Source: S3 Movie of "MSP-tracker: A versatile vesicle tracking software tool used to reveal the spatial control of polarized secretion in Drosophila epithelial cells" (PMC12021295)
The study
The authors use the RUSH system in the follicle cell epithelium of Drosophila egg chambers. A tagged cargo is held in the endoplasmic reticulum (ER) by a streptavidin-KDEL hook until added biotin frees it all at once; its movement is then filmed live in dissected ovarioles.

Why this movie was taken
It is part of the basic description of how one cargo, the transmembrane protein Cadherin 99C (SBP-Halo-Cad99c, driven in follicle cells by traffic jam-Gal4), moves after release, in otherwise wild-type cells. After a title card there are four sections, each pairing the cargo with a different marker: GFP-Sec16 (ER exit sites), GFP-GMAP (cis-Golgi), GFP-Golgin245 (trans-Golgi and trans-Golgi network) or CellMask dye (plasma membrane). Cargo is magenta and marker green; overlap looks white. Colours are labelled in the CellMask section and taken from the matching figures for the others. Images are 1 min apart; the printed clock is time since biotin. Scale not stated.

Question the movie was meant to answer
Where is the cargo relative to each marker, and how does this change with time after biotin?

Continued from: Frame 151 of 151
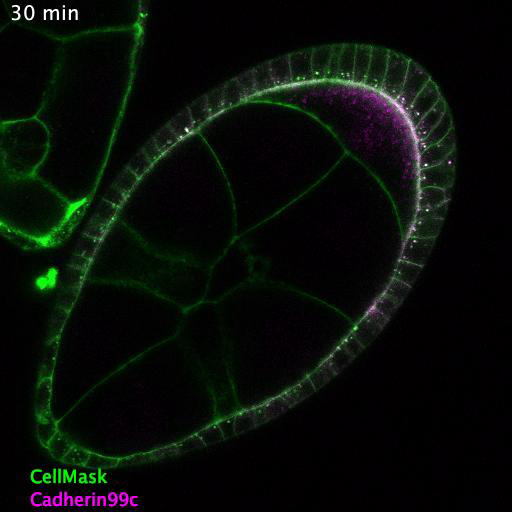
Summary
Biotin frees Cad99C from its ER hook, and a broad wave crosses many small, scattered Golgi stacks to the follicle cell surface. At 1 min, cargo lies mainly in the ER and nuclear envelope, with a weak excess already at many exit sites and Golgi, which are fully assembled. About 60% or more of Sec16 sites are clearly loaded by 7 min, and of GMAP and Golgin245 units by about 11 min; Golgin245 loading peaks near 80% at about 13–17 min. Spots without markers and faint cell outlines appear at about 17–20 min. Outlines strengthen to 30 min while the compartments empty unevenly: about a third of Sec16 sites, half of GMAP units and two-thirds of Golgin245 units still hold clear cargo. The markers stay punctate, as resident machinery should when cargo passes through. In the lengthwise egg chamber, the cytoplasm loses cargo while the apical line, already labelled at 1 min, stays about level except for local patches that brighten; some lateral membranes gain weakly. Release is synchronized, but later steps spread over many minutes, so ER, Golgi and surface pools overlap.

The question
The movie answers partly. Cad99C starts in the ER, with weak overlap on many Sec16 and GMAP units and less on bright Golgin245 units (frames 16, 52, 87). It then gathers in or beside Sec16 cups (frames 17–32), overlaps GMAP and shifts to one side (frames 52–71), and converges on Golgin245 (frames 87–106) before that overlap slowly declines (frames 107–116). Cargo overlaps CellMask mainly apically, weakly laterally (frames 122–151). The overall order is clear. The delay between cis- and trans-Golgi is not, because the stacks are small, each marker comes from a separate recording, and the Golgin245 plane jumps after 1 min. Final delivery is less certain: this apical surface shows little net gain, and CellMask overlap cannot prove insertion. The authors' companion recording of a stage 9 chamber, whose oocyte is dark, shows the apical line rising about fourfold by 29 min, mostly after 14 min, so stage, expression or background probably hides the arrival here.

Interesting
1. Lateral membranes gain Cad99C in all four recordings, although its known home is apical. Some carriers may fuse laterally, or inserted cargo may spread or be rerouted. New E-cadherin in these cells does reach the lateral membrane and is then endocytosed and recycled apically (PMC4792928), so there is a precedent. I am fairly sure of the lateral signal, not the route. Surface-only Halo labelling with cross-sections could follow it, with endocytosis blocked to test transcytosis.

2. Subapical spots containing cargo and CellMask become conspicuous by 30 min. The likelier reading is outward traffic, because Cad99C travels to the apical membrane inside Rab11 endosomes (PMC4958304), and such endosomes could also receive endocytosed dye. Retrieval from the surface or older leaked protein could contribute. Confidence is moderate; Rab5 and Rab11 markers, a membrane-impermeant Halo dye pulse and temperature-sensitive *shibire* would separate new from returning cargo.

3. Around a strongly expressing nucleus, Golgi stay loaded longer. High cargo load may saturate trans-Golgi export, making kinetics depend on expression. Confidence is low, because drift changes which Golgi are in view. Measuring ER and Golgi emptying in whole-cell volumes across expression levels would test it, ideally with endogenously tagged Cad99C.

